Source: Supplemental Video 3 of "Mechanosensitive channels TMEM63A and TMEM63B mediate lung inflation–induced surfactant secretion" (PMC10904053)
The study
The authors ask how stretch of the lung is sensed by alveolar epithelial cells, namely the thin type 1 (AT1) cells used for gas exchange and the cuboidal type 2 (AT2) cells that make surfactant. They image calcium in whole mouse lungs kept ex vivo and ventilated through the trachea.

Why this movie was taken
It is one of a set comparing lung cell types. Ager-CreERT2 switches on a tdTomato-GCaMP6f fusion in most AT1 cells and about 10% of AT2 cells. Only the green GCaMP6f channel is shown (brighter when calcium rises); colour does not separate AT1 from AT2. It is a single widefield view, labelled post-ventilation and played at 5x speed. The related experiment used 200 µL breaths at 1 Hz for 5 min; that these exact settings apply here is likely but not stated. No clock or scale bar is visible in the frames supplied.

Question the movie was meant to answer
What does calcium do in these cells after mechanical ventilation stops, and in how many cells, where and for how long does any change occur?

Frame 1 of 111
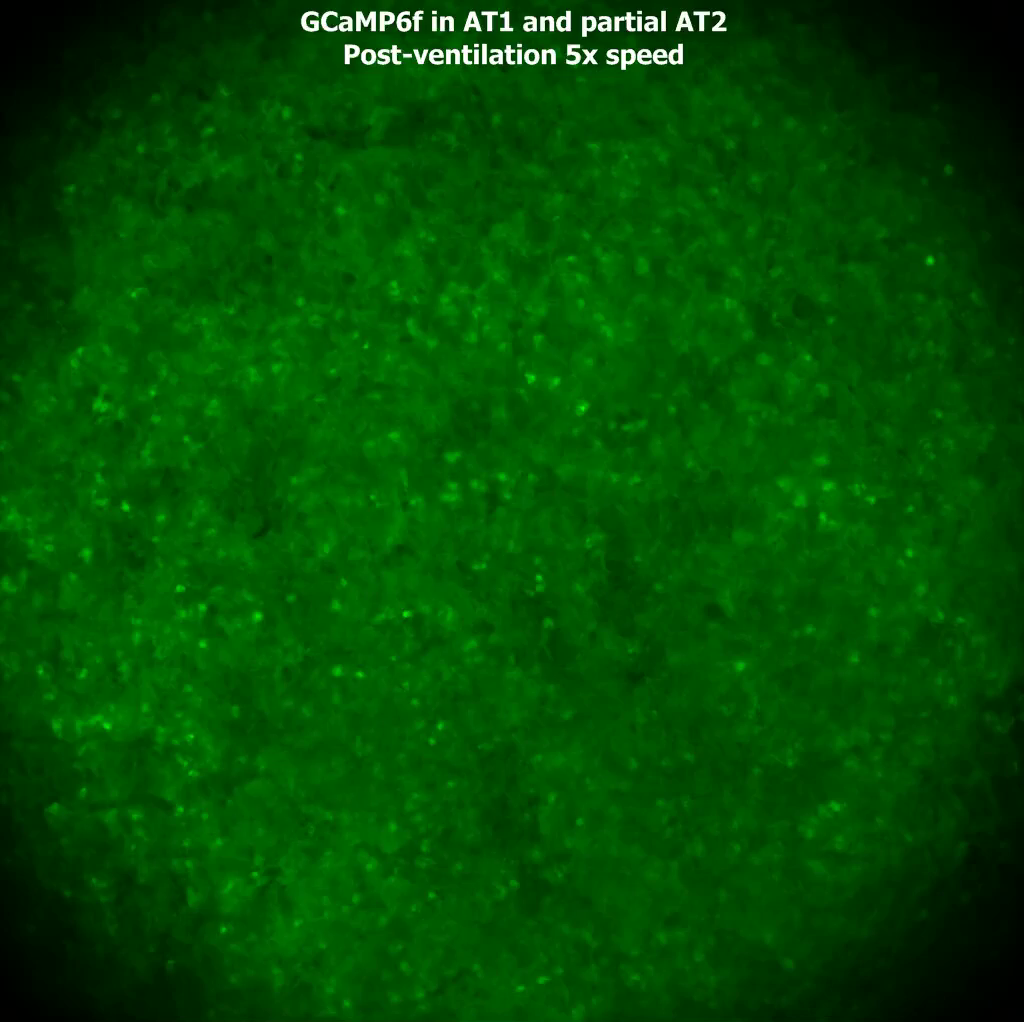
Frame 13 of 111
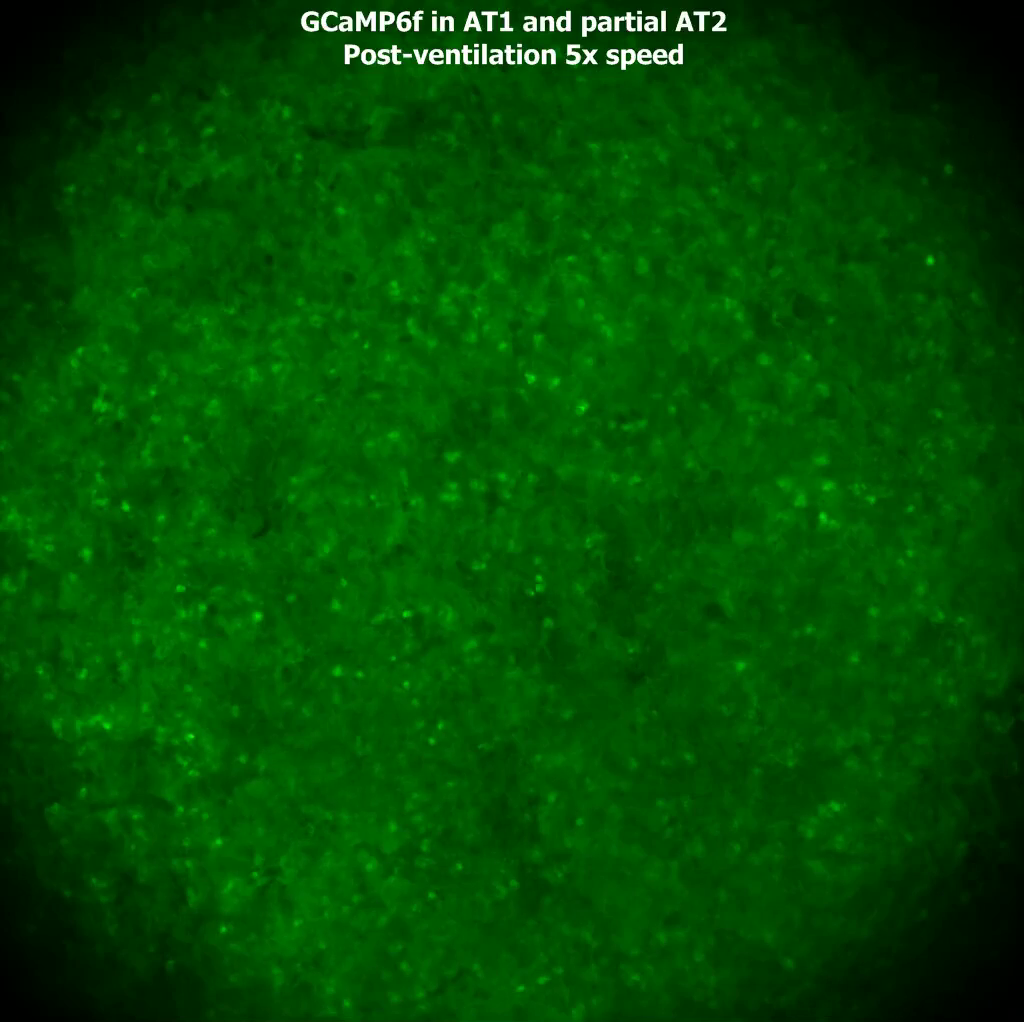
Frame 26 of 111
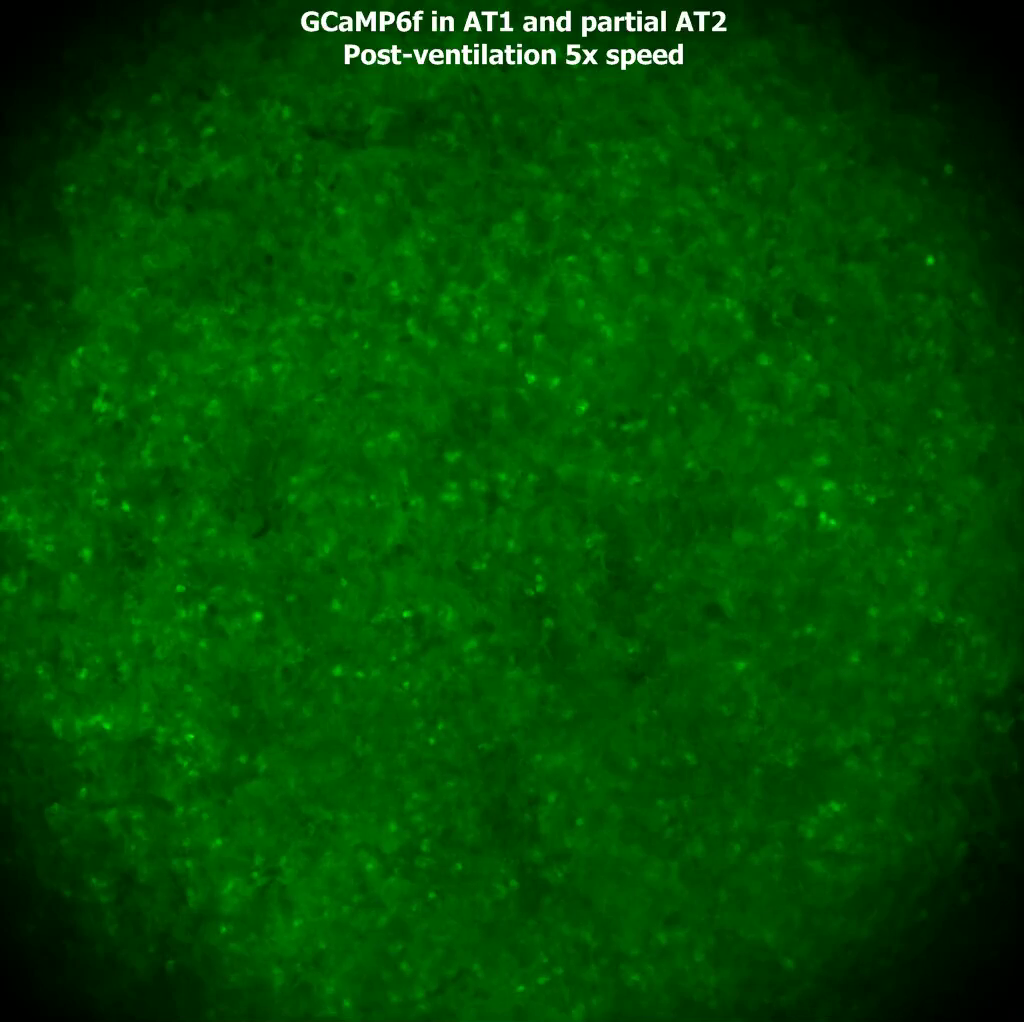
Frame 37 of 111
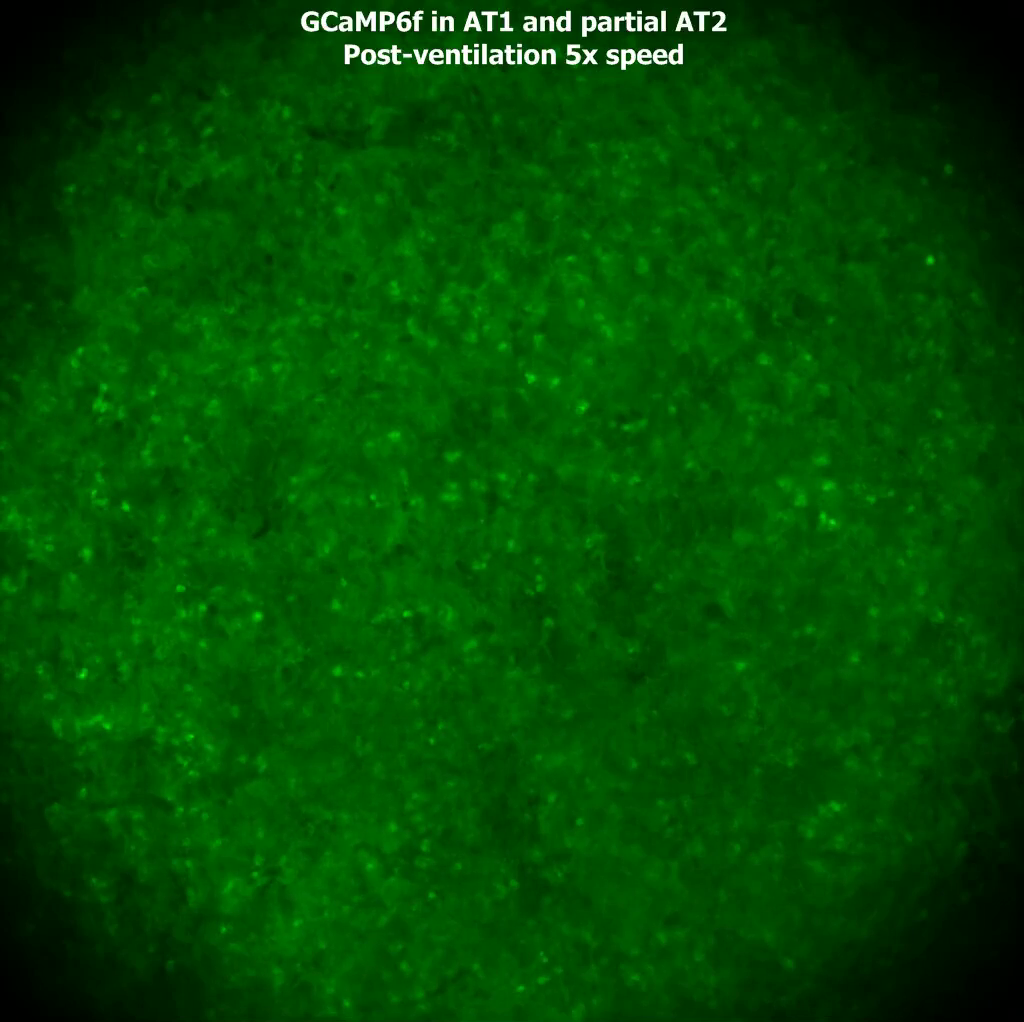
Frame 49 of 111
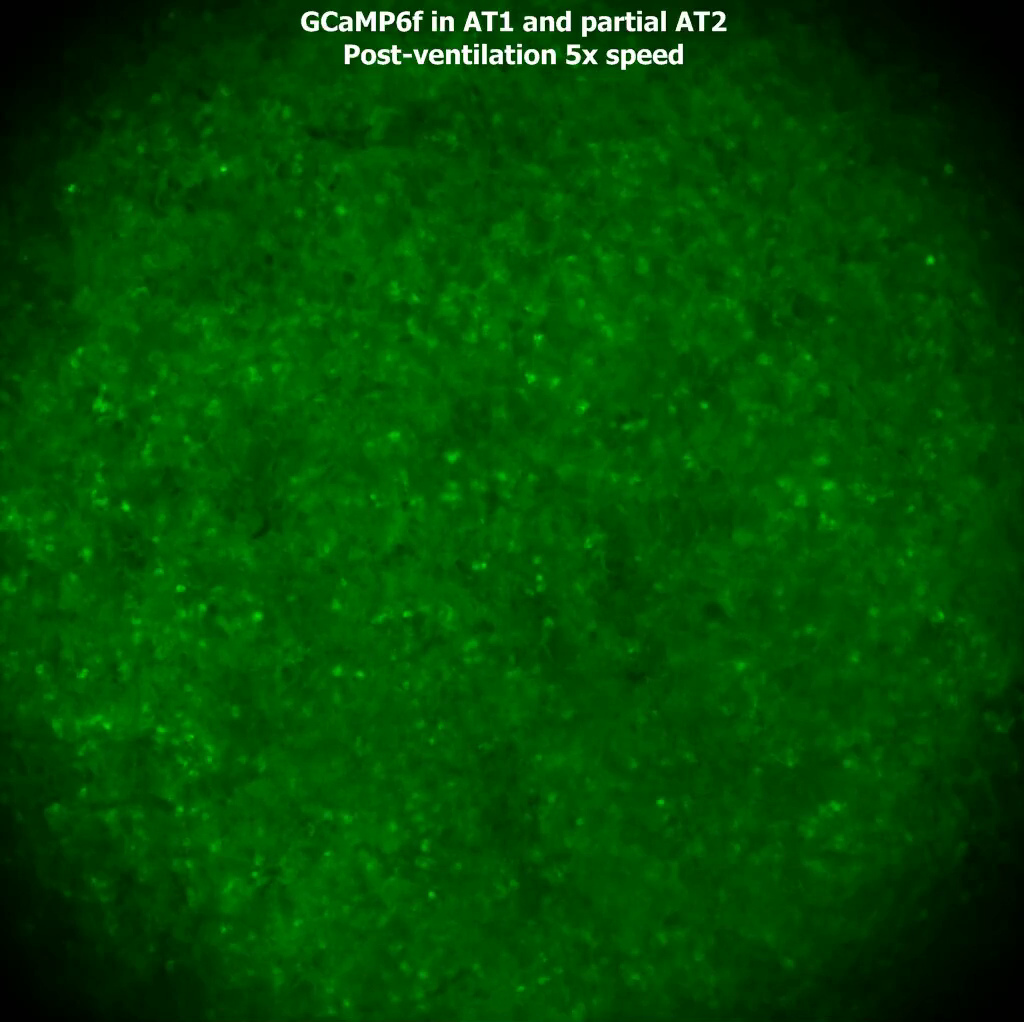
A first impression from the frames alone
Post-ventilation calcium activity is confined to a compact-cell minority while the AT1-like sheet stays level. Seen: about 140 of roughly 830 compact spots change clearly at some time, while the sheet-like signal between them stays nearly level to frame 105. Known from the background: the driver labels most AT1 cells but only about 10% of AT2 cells. Inference: the active cells may mostly be the labelled AT2 minority. If so, the cell type with most of the stretched surface keeps no visible calcium activity after stretch, while the surfactant cells do. AT1 cells could still act upstream during the breaths, which were not recorded here, or signal too weakly to see in thin sheets under out-of-focus light.

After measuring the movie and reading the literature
Few compact lung cells flash after ventilation
In this one movie, taken after ventilation stopped, about one in six of the small bright lung cells flashes with calcium and no clear flash of the sheet between them was found, but the movie cannot say whether the flashing cells are surfactant cells or the bodies of thin gas-exchange cells.

The identity of the flashing cells was not tested and cannot be from this file: 0 of 149 active sites has a known type. What follows is one movie of one lung, with no replicate and no recording before ventilation in this mouse line.

Seen. The lung expresses a calcium sensor in most AT1 cells and about a tenth of AT2 cells. The field barely moves and does not saturate. After registration, 149 sites rise clearly and 9 fall as far; 13-19% of 849 compact spots are active, depending on threshold. The same measure finds 4 sites in an AT2 lung before ventilation and none in macrophages after it, but hundreds in AT2 cells after ventilation. Of 101 strong events, 97 are compact, though 18 have no compact spot visible at rest. The average of the sheet only dims, by 2.3%. Local scanning of 46% of the field found no clear sheet-wide flash, but weak rises outnumber falls 28 to 5, and one diffuse patch brightens by about 6% more than once. Injected cell-sized flashes were always recovered at 9% of displayed brightness, usually at 5%, rarely at 2.4%. Level therefore means no clear change above roughly 5-9% of a signal that is probably mostly out-of-focus light.

Not settled. Compact shape does not identify AT2: there are about six times more compact spots than a tenth of the AT2 population could supply, and the supplement shows compact labelled bodies lacking the AT2 marker. Yet these flashes match AT2 flashes in size, with no halo, in the 41 events that could be compared. Scaling the AT2 movie accounts for 42-81% of events, the paper's means for about 40%. Timing and duration differ somewhat from the AT2 movie, which is also less steady. A mixture is the most economical account (inference).

The paper already reports sparse transients in this line and plots them as AT1; no rule for excluding AT2 cells was found in the passages read. What is left is a caution about that label and a bounded sheet measurement. The nearest other paper opened, a review, casts AT1 as ATP source and AT2 as responder.

Deciding test: stain the same field for AT1 and AT2 markers, or use optical sectioning with an AT1-restricted sensor and ATP as positive control.

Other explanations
1. Active cells are mostly labelled AT2 (first reader): about 25% as a clear majority. For: identical footprint and no halo; active spots have more contrast and are slightly tighter; carry-over could reach 81%. Against: paper-based estimate is about 40% and the lowest movie estimate 42%; tighter and brighter may only mean better focus; AT2-movie events last slightly longer (17 vs 15 frames, P=0.04) and 204 of 688 peak in the first 10 frames against 13 of 101 here, though motion and start time confound both.
2. Active cells almost all AT1 bodies, as the paper's plots label them: about 10%. For: authors count AT1 transients in this line. Against: the label includes AT2, and no separation rule was found.
3. AT1 sheets truly silent (can overlap 1 or 2): not separable. Local changes above about 5-9% of displayed brightness are excluded in the scanned area, apart from the few borderline sites in a check, but most of that light is probably out of focus, so larger real changes could hide.
4. Noise, drift, bleaching or compression as the source of the spot flashes: under 2%, from rise/fall asymmetry and the near-empty controls.

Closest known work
PMC10904053 (source, opened): same movie, sparse activity reported and plotted as AT1. Left over: the sheet measurement with a detection limit, and the estimate of AT2 carry-over.
PMC5979391 (opened, passages): nearest other paper; a review in which stretched AT1 cells release ATP that drives AT2 calcium and exocytosis. Same division of roles; no sheet-versus-body calcium in the passages read.
Not opened, abstracts only: PMC9529882 (live-lung imaging, AT2 calcium and surfactant), PMC12890529 (hyperinflation raises macrophage calcium via Cx43), PMC3652760 (P2X7 across AT1 and AT2).
Eight searches returned no comparison of AT1 sheet and compact-cell calcium after ventilation. Older in situ lung calcium studies that I recall were not retrieved, so absence from print is not shown.

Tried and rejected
Drift, saturation, bleaching and compression as the source of spot flashes. Sheet halo as an AT1 sign: none beyond the AT2 movie. Sheet-only flashes: none clear, a few borderline sites, one of them diffuse and repeating. Duration as a cell-type marker: overlap too large, as in Fig. 1C. AAV AT2 movie as a density replicate: sparse, different sensor and playback speed. A full-resolution injection test gave no output and was redone at 4x binning. Not done: inspecting the 4 large events; counting red-only bodies in Suppl. Fig. 1A.

